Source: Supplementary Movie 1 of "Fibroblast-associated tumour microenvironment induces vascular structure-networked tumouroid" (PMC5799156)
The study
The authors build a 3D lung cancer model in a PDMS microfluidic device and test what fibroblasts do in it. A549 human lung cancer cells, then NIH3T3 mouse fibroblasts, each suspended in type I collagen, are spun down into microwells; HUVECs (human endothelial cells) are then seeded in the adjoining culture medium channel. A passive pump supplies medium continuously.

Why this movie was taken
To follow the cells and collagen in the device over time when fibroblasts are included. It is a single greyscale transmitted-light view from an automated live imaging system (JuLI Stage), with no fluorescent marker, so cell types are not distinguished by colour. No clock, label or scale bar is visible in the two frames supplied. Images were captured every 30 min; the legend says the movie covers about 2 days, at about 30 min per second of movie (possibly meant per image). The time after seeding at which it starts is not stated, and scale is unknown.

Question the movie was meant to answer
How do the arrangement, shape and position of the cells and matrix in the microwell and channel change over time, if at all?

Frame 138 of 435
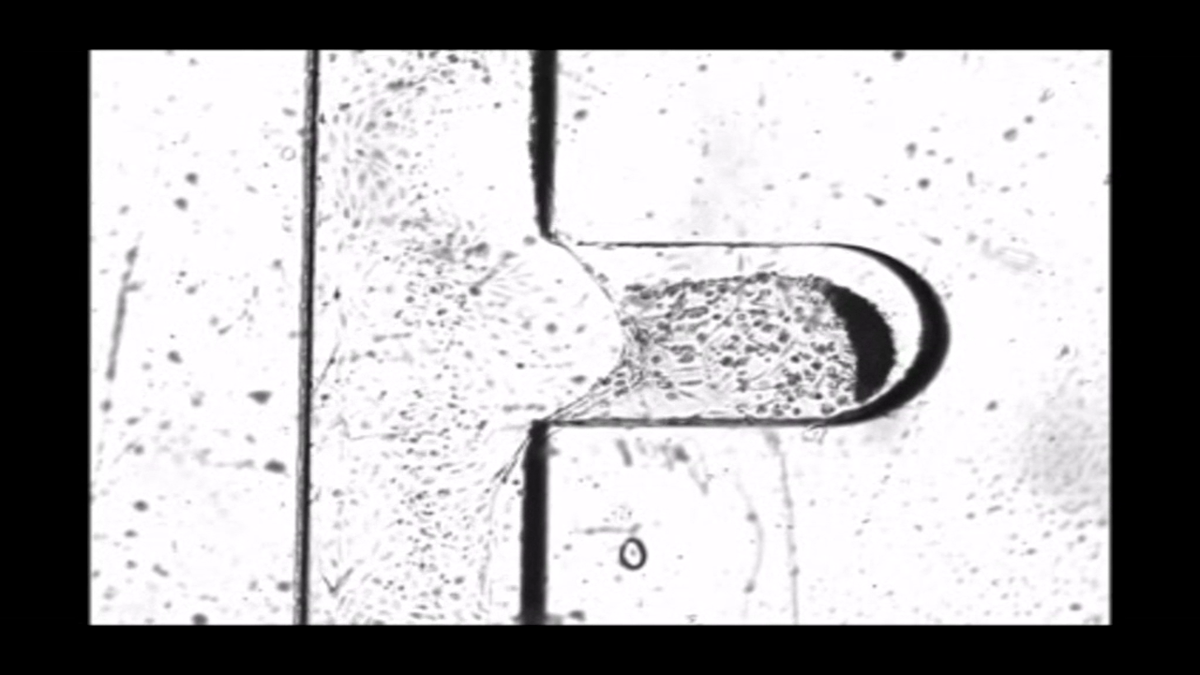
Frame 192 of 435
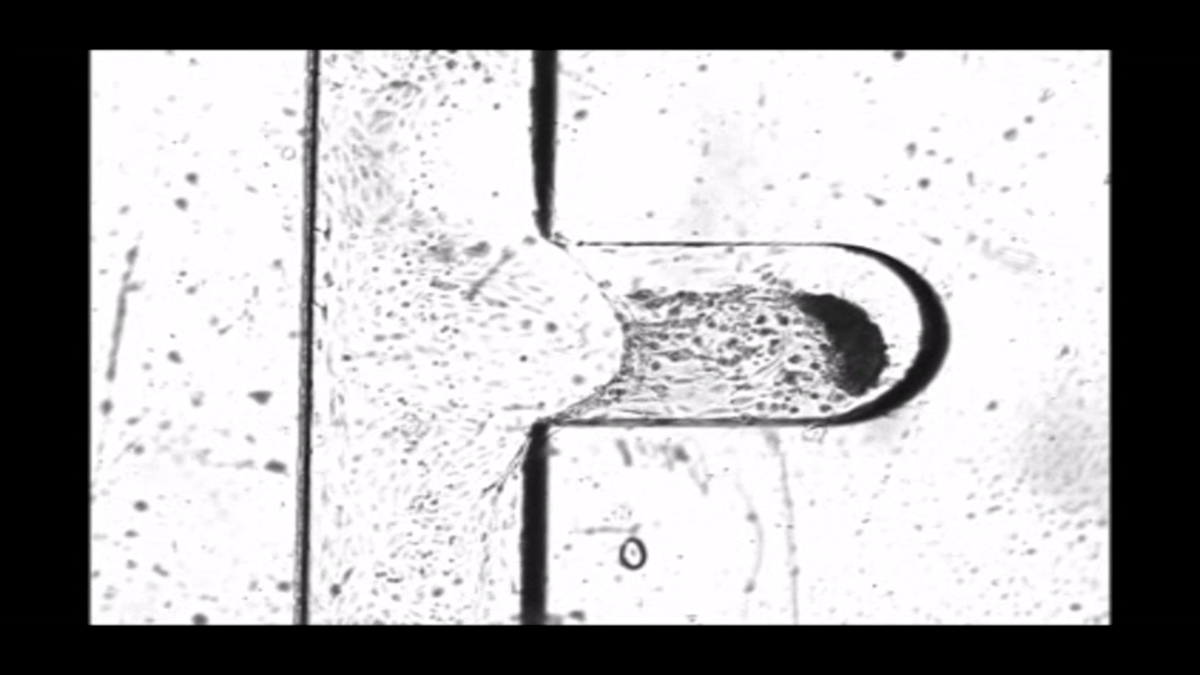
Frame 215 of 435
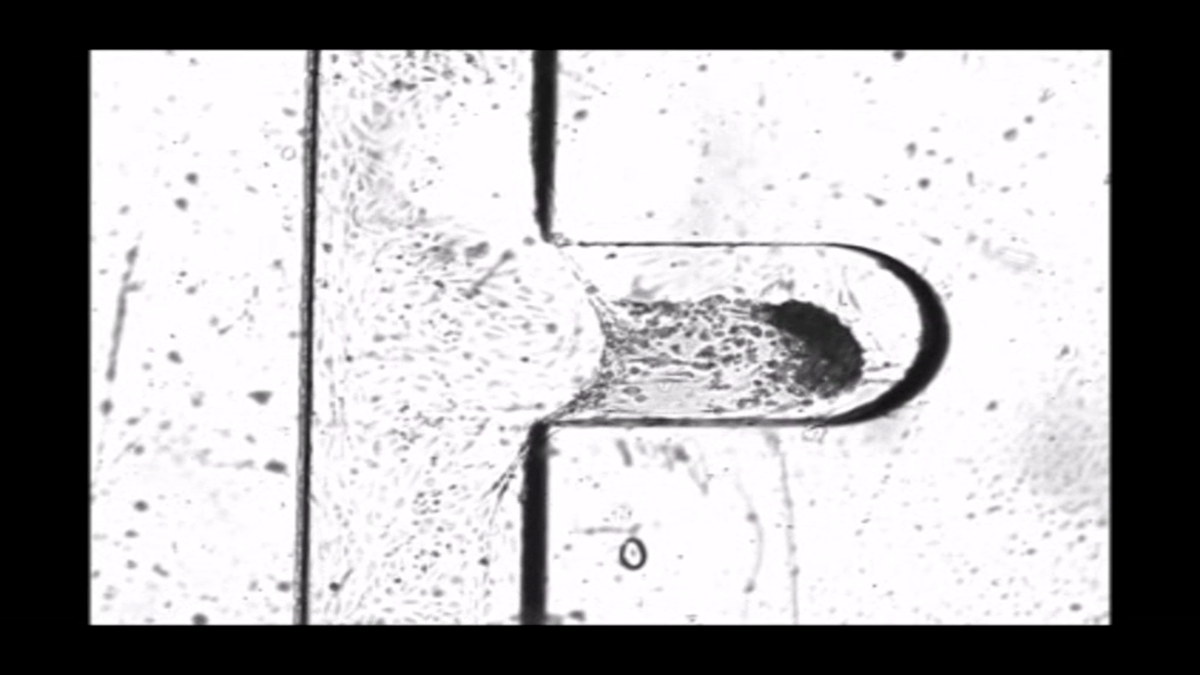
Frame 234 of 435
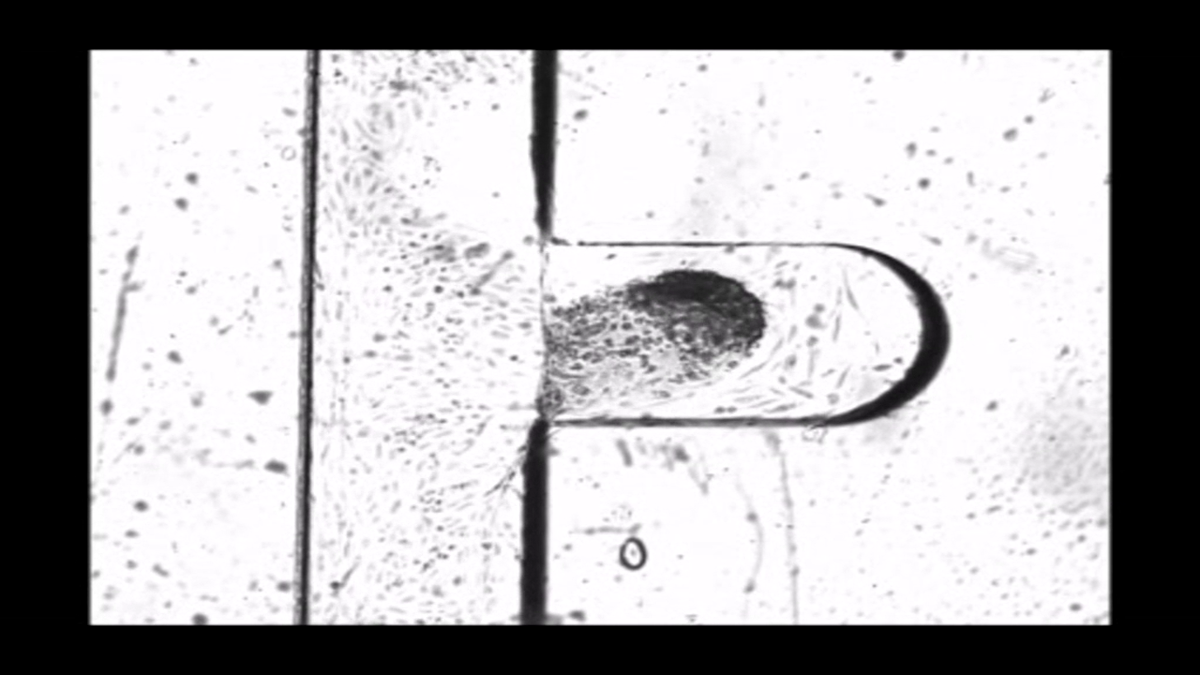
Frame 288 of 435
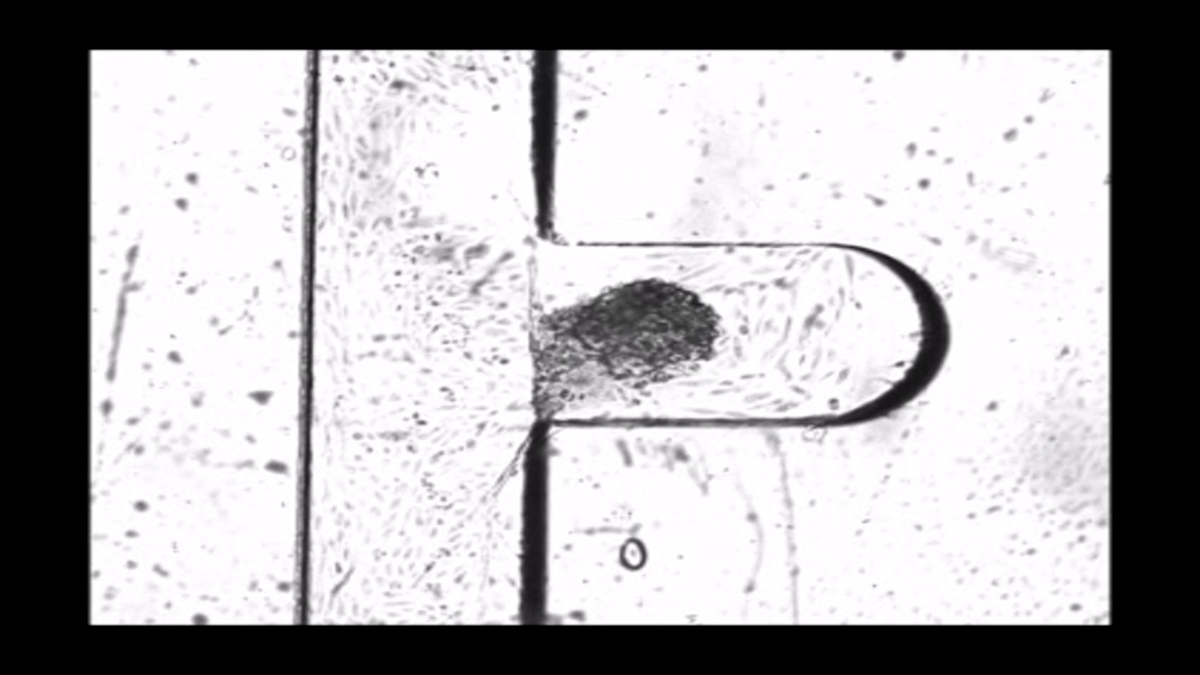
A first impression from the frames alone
Loss of the last trailing tether may trigger the fastest retraction. Seen: in frames 215 and 222 a thin straight line still joins the dark end of the tissue to the region of the end wall. By frame 234 it is gone, the free end has jumped further than over the preceding similar interval, and the dark body has swung sideways. Frames 246-271 show a thin curved line near the end wall that could be a recoiled remnant. Inference: a few cell or collagen tethers carried enough load to slow the tissue, so the pace of compaction was set by serial failure of adhesions rather than by a rise in contractility. Known: detaching a stressed collagen gel lets it contract quickly. The unusual point is that one or a few late tethers may act as the rate-limiting switch in this device.

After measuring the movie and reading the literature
Tissue slides before its last tether lets go
In the one well filmed, a contracting tumour-fibroblast tissue was already speeding up and sliding toward the channel while its last visible strand still touched it, so losing that strand did not start the retraction, although the tissue did shorten fastest just afterwards.

The tissue in this well is a collagen block of fibroblasts with a dense cap, probably the A549 cells, at its far end. It leaves the closed end, travels to the channel and rounds up. The first reader proposed that failure of a last thin tether set off the fastest retraction. There is one well and one such event, Movie 2 begins after it, and no force or cutting experiment exists, so any cause is untested.

The tether is real. Two fine processes touch the free end in frame 215 and one straight line in 222. By 228 the tissue has drawn clear of the line's faint tail by roughly 20 pixels, and from 234 a short spindle stays at the same spot. It is most simply a cell stuck to floor or wall, stretched and then released. The later curved line is another spindle, already there in 204-222.

Timing speaks against a trigger. Only about every sixth frame is a new image and the background does not drift. From 185 to 251 the free end moves 2, 3, 6, 7, 9, 24, 38, 36, 17, 11 and 4 pixels per new image. All five steps from 198 to 222 are larger than the last, and the rise from 9 to 24 happens with the line in contact. Contact is lost during the 38-pixel step.

One result favours the reader. Tissue length, corrected for the sideways swing, shrinks by 5 pixels with the line attached, 11 in the pair containing contact loss and 21 in the next pair, its maximum. The largest swing also follows. The tether may thus have contributed to late compaction; at 30 min sampling I cannot separate this from release elsewhere.

Earlier motion is mostly sliding. From 198 to 228 the tip moves 84 pixels and the mouth edge 64, about 76%, or roughly 70-90% across detection settings. Tracking inside the tissue agrees. The curved mouth edge straightens and nearly stops, and shortening then dominates. Spread cells are exposed on the floor and stay put. I infer that adhesion failed over a broad area and that mouth-side tension pulled; the timing of side and floor detachment could not be measured, and rising contractility remains possible.

The source paper already reports detachment from the well bottom and fibroblast-driven movement into the channel, shown in Fig 2 and Supplementary Figs 5-6. Shrinkage of anchored fibroblast gels on release is known (PMC6650198). What remains is the kinetics of one spontaneous release.

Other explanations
1. Last-tether switch (the reader's). For: contact loss falls in the interval where the free-end step rises from 24 to 38 px; shortening goes 5, 11, 21 px across and after loss, and the main swing follows; the cell shortens afterwards. Against: tip acceleration, mouth motion and the first shortening all start with the line in contact; the mouth edge also speeds up in the loss interval; other contact areas are vacated in the same images. In its strict form (trigger) about 12%; as one contributor, not excluded.
2. Rising contractility rather than adhesion failure. For: smooth acceleration, and shortening that grows to 21 px per image pair. Against: until 228 most motion is sliding (length 265 to 248 px from 204). No force readout. About 17%.
3. Flow or pressure change in the channel. For: the mouth boundary moves with the tissue. Against: no jump or drift in background and smooth motion over several images. No flow record. About 8%.
4. Movie artefact. Start and end stills are spliced in, but distinct images at 192-251 are 5-7 frames apart and drift is zero. About 3%.

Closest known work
Nearest opened: PMC6650198 (passages): anchored fibroblast-collagen matrices build tension and shrink when deliberately released, more so with time in culture. Same: attachment holds back stored tension. Differs: the whole matrix is freed by hand, not gradually in a one-ended well. What is left as new is only the kinetics of one spontaneous release: sliding first, peak shortening later.
PMC5799156 (source; passages and figures opened): same detachment and movement to the mouth; no kinetics or tether.
PMC6702460 (passages): microscale fibroblast gel contraction device; cites Chen et al. 2008 on substrate adhesion and lattice contraction (title only, not opened).
PMC7537788 (passages): 2-hourly microgel contraction kinetics with rapid early contraction; no wall tether.
PMC12385777 (not opened; abstract opening): collagen microtissue on engineered microstrings.

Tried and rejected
Single tether as trigger: rejected by timing, though not as a contributor. Recoiled remnant at 246-271: rejected. Splice or stage jump: rejected for 192-251. Phase-correlation drift test: failed a known shift, replaced. Template matches after 228 at the dark end: low scores or implausible displacement, not used. Lower-edge detection and the area mask before 215: contaminated by floor cells and the wall, so side detachment is not timed. Swing as the source of apparent shortening: tested with a two-dimensional axis length, which barely changed the result. Replication in Movie 2: impossible.

